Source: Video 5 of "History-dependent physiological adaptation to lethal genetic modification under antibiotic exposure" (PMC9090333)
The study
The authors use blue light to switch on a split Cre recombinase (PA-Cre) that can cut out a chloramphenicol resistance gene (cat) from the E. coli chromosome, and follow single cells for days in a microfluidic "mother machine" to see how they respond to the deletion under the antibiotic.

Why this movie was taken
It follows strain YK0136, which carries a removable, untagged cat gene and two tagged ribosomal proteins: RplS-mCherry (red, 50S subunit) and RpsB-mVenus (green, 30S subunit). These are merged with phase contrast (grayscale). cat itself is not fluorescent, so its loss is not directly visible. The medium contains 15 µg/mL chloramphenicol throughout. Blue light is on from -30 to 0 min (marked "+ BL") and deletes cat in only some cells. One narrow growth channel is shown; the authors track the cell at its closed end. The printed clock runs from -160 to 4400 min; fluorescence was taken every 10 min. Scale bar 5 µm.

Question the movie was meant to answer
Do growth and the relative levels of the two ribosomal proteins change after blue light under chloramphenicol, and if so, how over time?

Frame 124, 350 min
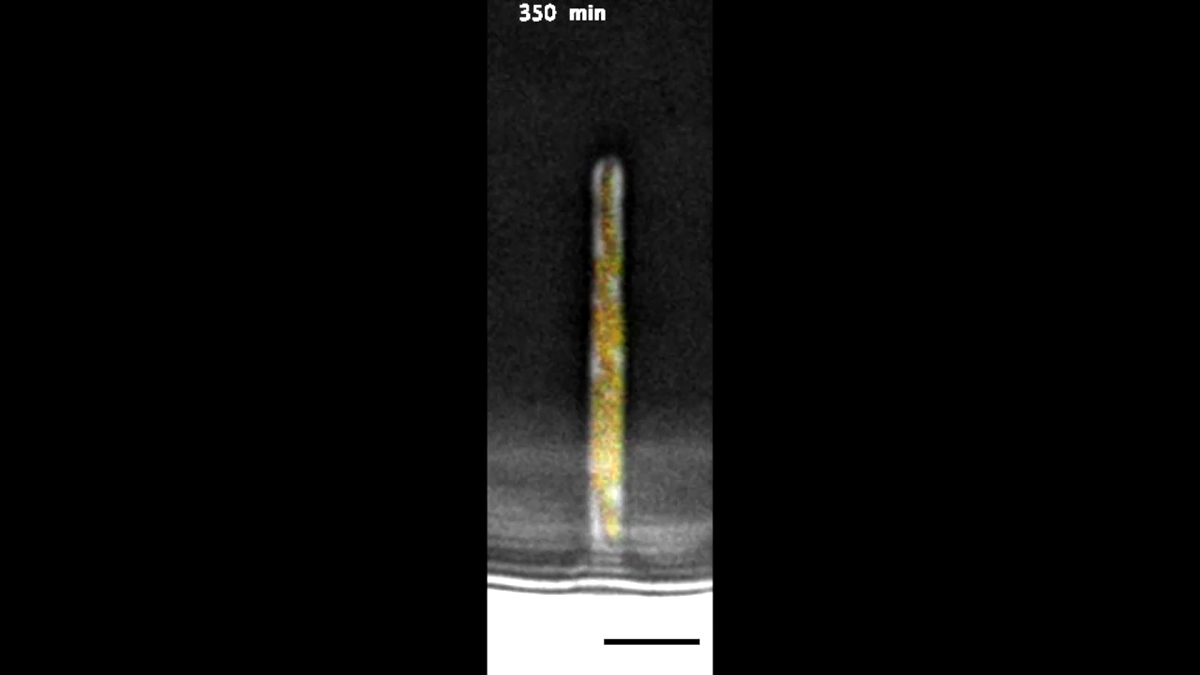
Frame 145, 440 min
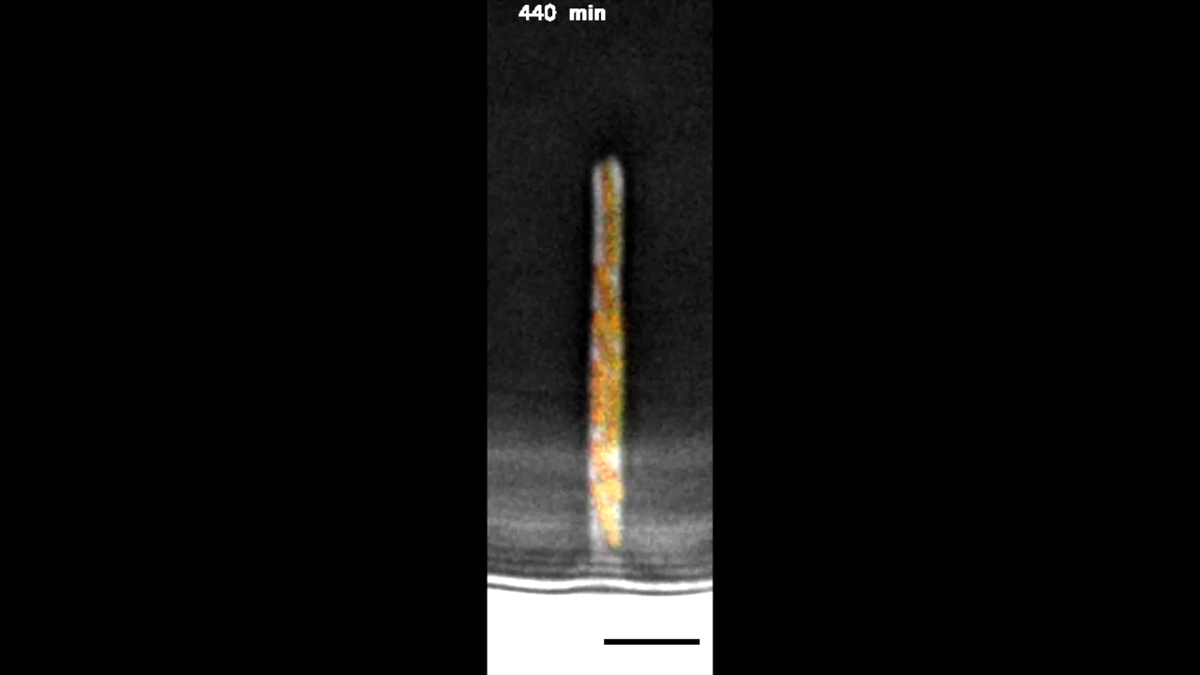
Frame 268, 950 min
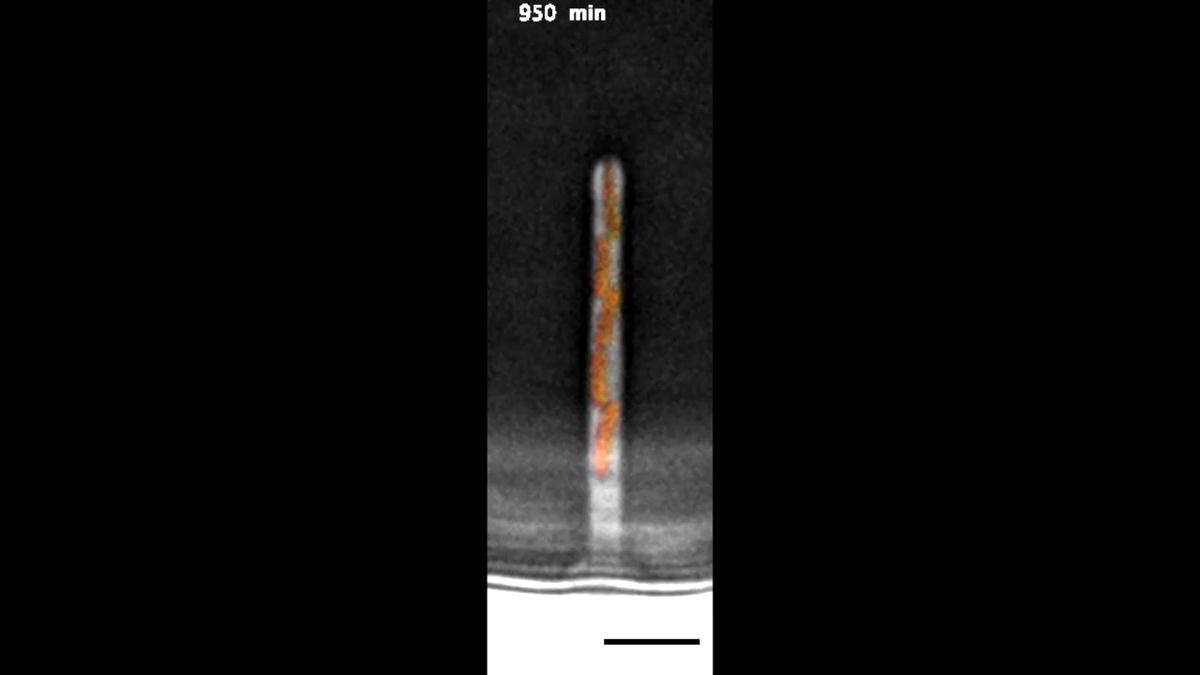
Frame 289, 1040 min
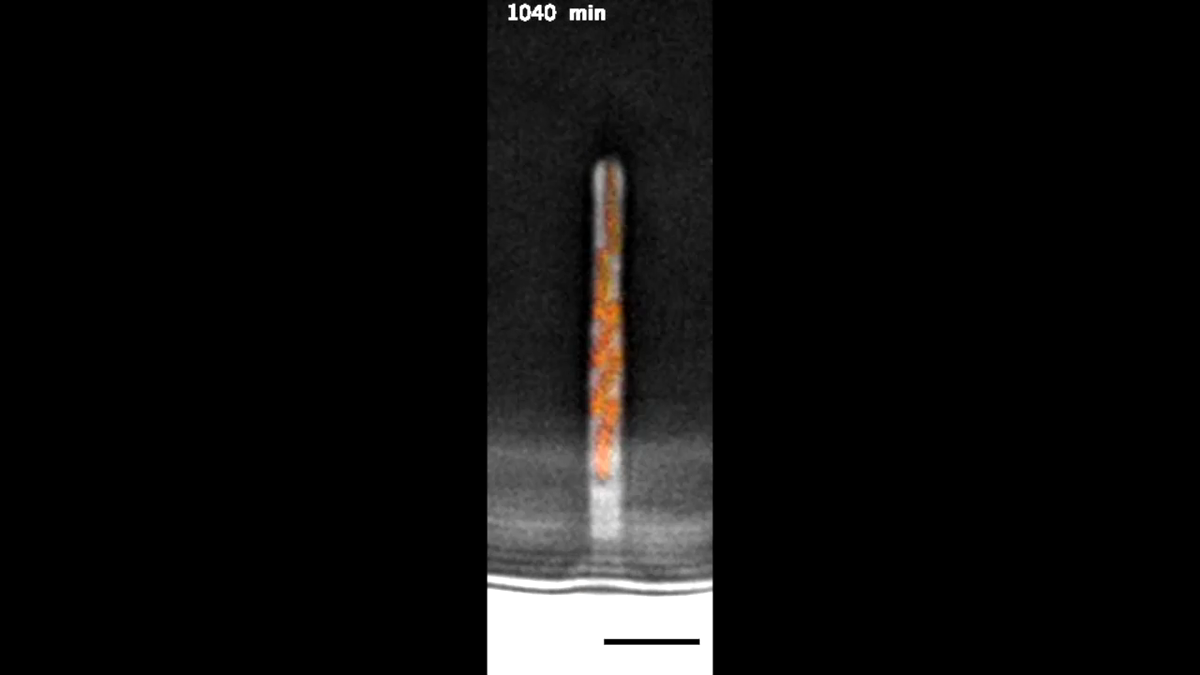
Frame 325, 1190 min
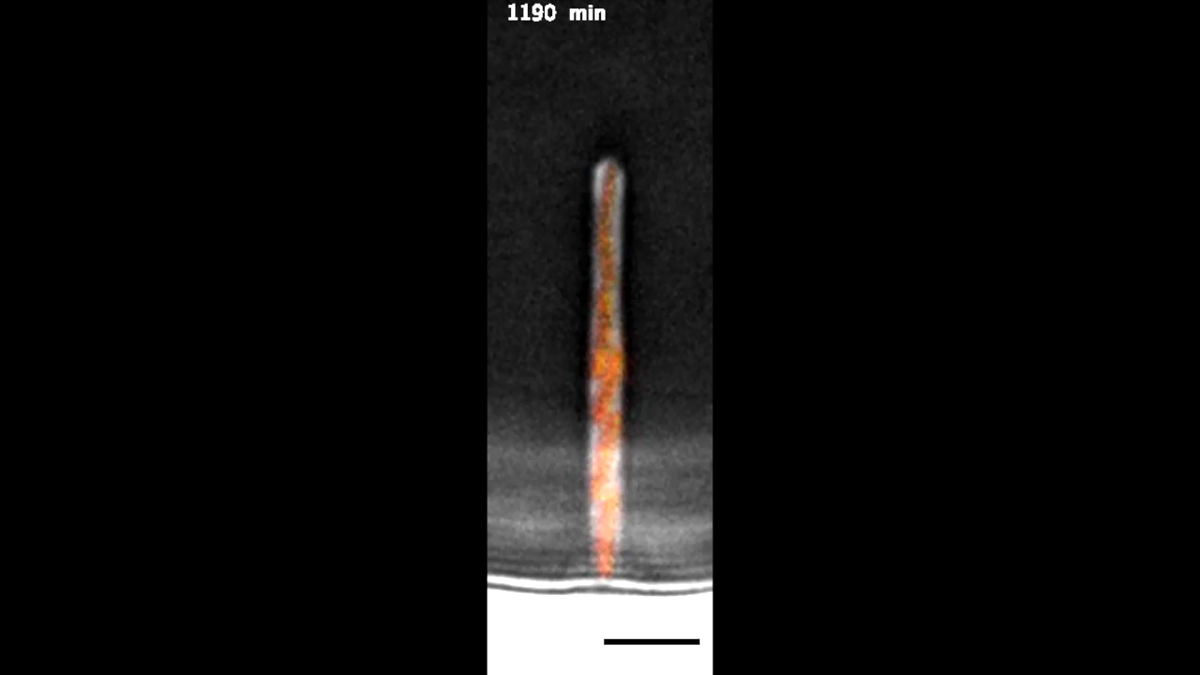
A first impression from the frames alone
Growing cells lose and then regain RplS:RpsB balance under continuous chloramphenicol, over about two days. Seen: both reporters rise from about 260 min. RplS-mCherry then dominates, the ratio peaks at about five times its pre-light value near 1950-2050 min, and it is back at that value by about 3110 min. Cells keep elongating, at slowest doubling in about a day. Established: partial translation block raises ribosome content while growth slows, and subunit protein synthesis is normally coordinated. Inference: if cat was cut out, the lineage re-established coordinated subunit synthesis without the resistance enzyme. Recovery takes longer than any simple dilution of inherited enzyme, which should already be far advanced during the slowdown, so it suggests slow physiological reprogramming. A retained cat copy or a mutation is not excluded by the movie.

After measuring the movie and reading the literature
Cells rebalance ribosome proteins while still under antibiotic
In one filmed bacterial lineage, light that can delete the resistance gene was followed by an excess of one ribosome protein over another for more than a day, and then by a return towards the starting proportion as growth picked up with the antibiotic still present; this is the source paper's own headline result.

Chloramphenicol blocks translation at the large ribosomal subunit, and cat protects by inactivating the drug. Here light can excise cat while the drug stays on. The reader saw the large-subunit reporter RplS outgrow the small-subunit reporter RpsB for more than a day, then fall back, in cells that kept elongating.

What remains untested comes first. Cat is invisible in this strain and this channel's cells were not recovered, so deletion here is inferred from slowing. The colours are scaled display values: plausible black levels give a peak between 2.6 and 8.2 times the start, against 5.2 as displayed. Undeleted cells drift down in the paper's plot; correcting for that by eye leaves 1.3-1.7 at 3100-3400 min, where the movie shows about 1.

With those limits, the course is real in 1 of 1 closed-end lineage and in all four zones of its channel: 2.2 at 500 min, about 5 at 1900-2050, 1.0 at 3200 as displayed. The cell fades gradually and is not replaced. Its slowest doubling is 18 to 35 hours, depending on the edge rule. During the fall, total red rises more slowly than length and green slightly faster, which suggests dilution of excess RplS, but the same measure is inconsistent with length before 2050 min.

In 1 of 1 control movie, cells that lost cat before the drug redden and do not return before the closed-end cell collapses after about 3820 min; red is partly saturated there. Video 2 shows slowing and regrowth in the sister strain.

The paper reports all of this: abstract and Video 5 legend, Fig. 5 and Fig. 6. It counts 158 of 344 deleted lineages restored and 0 of 1138 pre-deleted ones. In the sister strain, 5 of 5 non-fluorescent populations lacked cat and were again susceptible, and 4 of 5 carried no mutation. Halted lineages also drift down late, to about 1.7, so a falling ratio is not by itself a sign of regrowth. Mechanism is unknown to the authors too.

The nearest independent paper opened, PMC4344731, shows a small bulk shift with chloramphenicol and no recovery. After 3900 min the ratio rises again in every zone, most at the mouth; in one channel, with possible optical causes, this is only a lead. The finding is ordinary in the sense that its authors already published it.

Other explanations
1. Optical drift: the undeleted median sinks to about 0.6 by 70 h. With the by-eye correction the 5.9 peak still falls to 1.3-1.7 at 3100-3400 min, so drift contributes but is not the main cause. About 5% as main cause.
2. Display black level inflating the swing: certain to affect the fold size (2.6-8.2); cannot create the direction.
3. Retained or extra cat copy: 5 of 5 YK0083 populations negative; untested here. About 6%.
4. Resistance mutation: 46% recovery is too frequent, 4 of 5 populations had none, and 5 of 5 were susceptible when retested; untested here. About 4%.
5. Intruding undeleted cell at the closed end: against it, gradual continuous fading in 1 of 1 lineage. About 2%.
6. Fluorophore maturation or turnover differences rather than subunit amounts: not excluded; about 3% as main cause, possible contributor.

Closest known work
PMC9090333 (opened): the source; same movie, observation and interpretation. Nothing in the reader's finding is left as new.
PMC4344731 (opened, passages): nearest independent paper. E. coli with fluorescent L1 and S15 in chloramphenicol reaches a reporter ratio of about 1.20 after 7 h. Same kind of imbalance; bulk culture, no gene deletion, no multi-day return.
PMC11505724 (opened, passages): chloramphenicol and 50S maturation, discusses unbalanced ribosomal protein synthesis; no single-cell recovery.
PMC10262074 (search listing only): methods for photoactivatable Cre deletion.

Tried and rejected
- Saturation or colour-specific background drift as the source of the excursion in Video 5: not found at sampled times.
- Replacement of the closed-end lineage: not found.
- Black-level test: fold size not robust, direction robust.
- Drift correction (undeleted curve read by eye): the return to exactly 1.0 at 3110-3200 min does not survive; 1.3-1.7 remains.
- First Video 6 measure of about 3.8x of baseline mixed cells and ignored red saturation; replaced by the closed-end measure.
- My earlier statement that the closed end does not redden late was too strong: its displayed ratio rises 0.27 -> 0.84, to no more than the starting value.
- 18.5 h doubling was biased by a moving threshold edge; fixed edge gives 35 h.
- First kymograph script failed for memory, rerun.

